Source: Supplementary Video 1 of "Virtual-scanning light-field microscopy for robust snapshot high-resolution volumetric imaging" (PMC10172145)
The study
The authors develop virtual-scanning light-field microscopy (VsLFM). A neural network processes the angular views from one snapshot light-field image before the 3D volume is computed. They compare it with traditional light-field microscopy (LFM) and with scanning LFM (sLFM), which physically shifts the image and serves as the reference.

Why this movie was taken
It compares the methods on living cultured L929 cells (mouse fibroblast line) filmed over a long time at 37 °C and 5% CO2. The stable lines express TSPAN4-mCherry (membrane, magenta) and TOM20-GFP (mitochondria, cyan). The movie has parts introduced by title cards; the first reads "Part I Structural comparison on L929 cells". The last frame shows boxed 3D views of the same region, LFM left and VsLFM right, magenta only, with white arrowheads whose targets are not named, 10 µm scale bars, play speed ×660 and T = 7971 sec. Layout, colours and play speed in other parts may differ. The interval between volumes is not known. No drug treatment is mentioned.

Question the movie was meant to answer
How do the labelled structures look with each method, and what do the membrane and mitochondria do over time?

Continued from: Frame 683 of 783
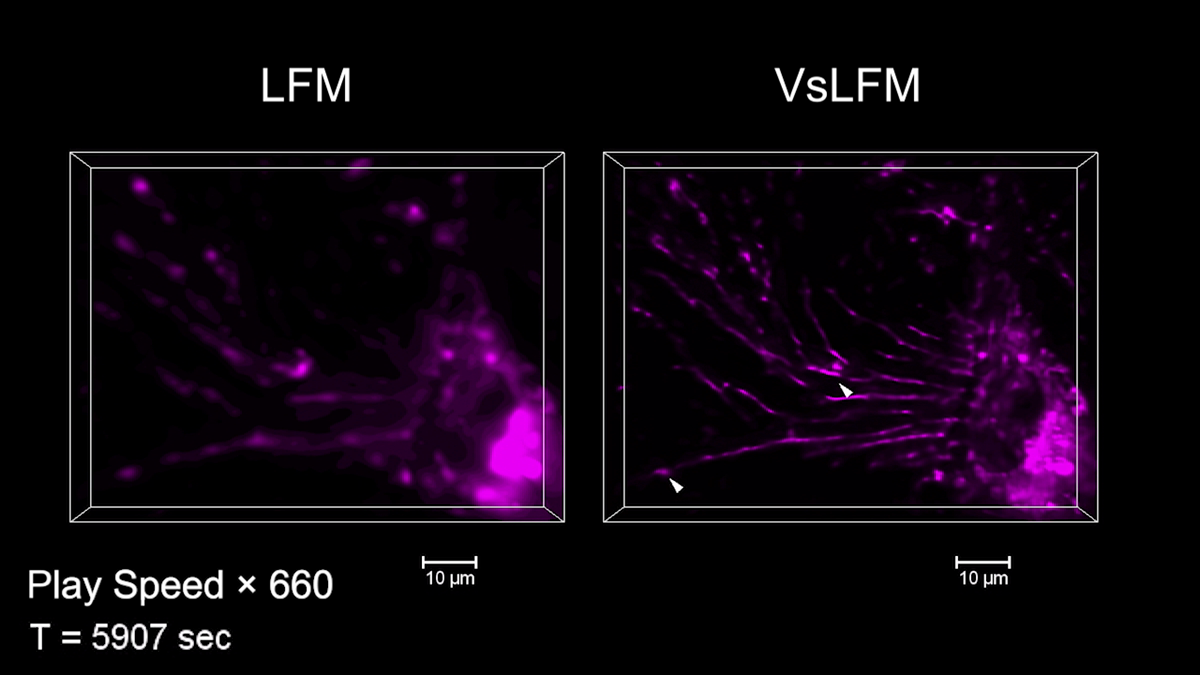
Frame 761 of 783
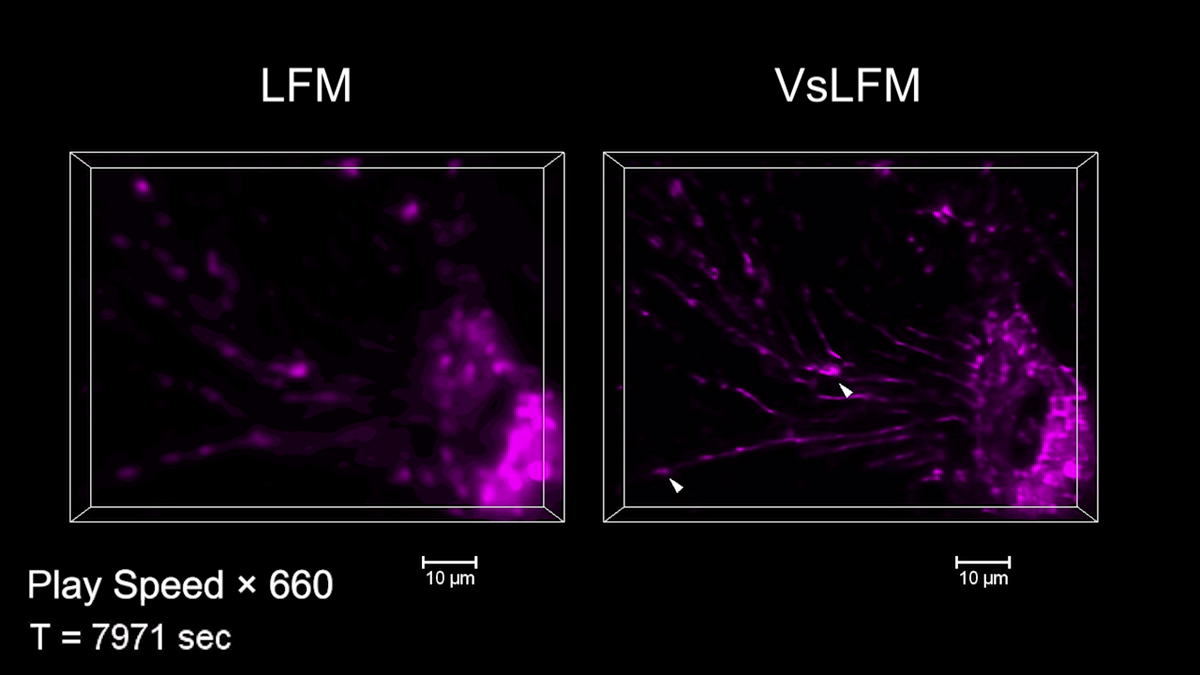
The fibroblast's rear has now nearly stalled: over 34 minutes its edge moves no more than about 1–2 µm, while the nuclear boundary with the TSPAN4-rich cluster shifts about 3 µm farther from the fan. The body may therefore be lengthening, or the organelles rearranging, while adhesions hold the rear and its tethers. A few short fibres become clearer along the lower rear flank, perhaps from small local withdrawals.

The cluster stays compact until about 6600 s, then spreads into a tall, lumpy crescent by about 7300 s along the nuclear side away from the fan. Endosomes and lysosomes are probably being redistributed along microtubules, although nuclear rotation or flattening could contribute. Part of the cluster has left the imaged volume, so its full shape is uncertain.

Most outer fibre ends hold, but one large TSPAN4 swelling at the fan's far upper end, fixed until about 5900 s, swings roughly 3 µm sideways between about 6000 and 7800 s and then returns near its place. It probably remains tied to a flexible tether after losing part of its anchorage, though a second body drifting past cannot be excluded.

Both arrowed swellings persist without clear growth, so long-lived attached migrasomes remain plausible but their formation is not shown. The fan dims by a similar fraction in LFM and VsLFM, and much of the wider view fades too, so bleaching probably explains much of it.

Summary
A migrating fibroblast retracts its rear by contraction and release of adhesions, while anchored tips draw membrane into tethers. In the first volume (T = 0), TOM20-labelled mitochondria surround each nucleus, and TSPAN4 is concentrated nearby, probably in endosomes and lysosomes. One cell carries a fan of TSPAN4-rich fibres up to about 55 µm long, and a broken row of mitochondria extends along its lowest process.

Once time runs, its TSPAN4 cluster rearranges within 14 minutes. Between 1249 and 2943 s the nucleus and cluster move about 6–7 µm away from the fan (roughly 14 µm/h), with the cluster reaching about 20 µm/h after 2680 s, and the crowded fibre root opens into long, parallel fibres along a broad rear (about 1700–2700 s). Most outer tips hold, so these are very probably retraction fibres. The rear then slows to 11–12 µm/h and nearly stops after about 4850 s, while the leading side passes out of the imaged volume. The cluster changes shape repeatedly but stays on the leading side. Two arrowed TSPAN4 swellings persist from about 2096 s to the end, consistent with migrasomes, and another at the fan's far end swings about 3 µm and returns. Fibres dim in both LFM and VsLFM, probably largely through bleaching.

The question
Partly answered. At T = 0 (frames 79–319), VsLFM closely matches sLFM, separating fibres, mitochondria and small vesicles that LFM merges, breaks or loses (frame 127 is clearest; for TSPAN4 in the fan, image correlation with sLFM is 0.96 for VsLFM and 0.77 for LFM). Without sLFM in Part II, fine changes there lack a reference.

Membrane dynamics are clear at the scale of the cell: frames 491–761 show the rear withdrawing, drawing out fibres and then stalling, in one cell. Migrasome growth or release is not shown, and the swellings' identity is unconfirmed.

Mitochondrial dynamics are not answered. TOM20 appears only at T = 0 and is absent once time runs, so transport, fission, fusion and expulsion cannot be judged.

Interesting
1. At T = 0, a TOM20-positive body lies on the lowest process, over 30 µm from the perinuclear mitochondria but only about 10 µm beyond a row of TOM20 pieces. The lower arrowed swelling later sits within about 2 µm of that place. A mitochondrion may have been kept in the fibre as the tail thinned, possibly through mitocytosis, which is known in L929 cells (PMC9023195). Moderate confidence that the positions match, low that the body became the swelling. Test by filming both markers with a matrix marker and membrane-potential dye, then correlative electron microscopy.

2. Newer fibre segments bend from older oblique ones. Retraction fibres may record changes in direction, with bends fixed by adhesions. Moderate confidence in the bends, low in the cause. Test by tracking the nucleus with labelled integrin or paxillin on patterned substrates.

3. The rear nearly stalls after its tethers lengthen, while the nucleus and cluster still creep forward. Tether tension could resist retraction, but weaker contraction, contact with its neighbour or phototoxicity could also explain it. Stall: fairly sure; cause: low confidence. Test by laser-cutting fibres, imaging myosin, and varying light dose in isolated cells, in a field wide enough to keep the front in view.

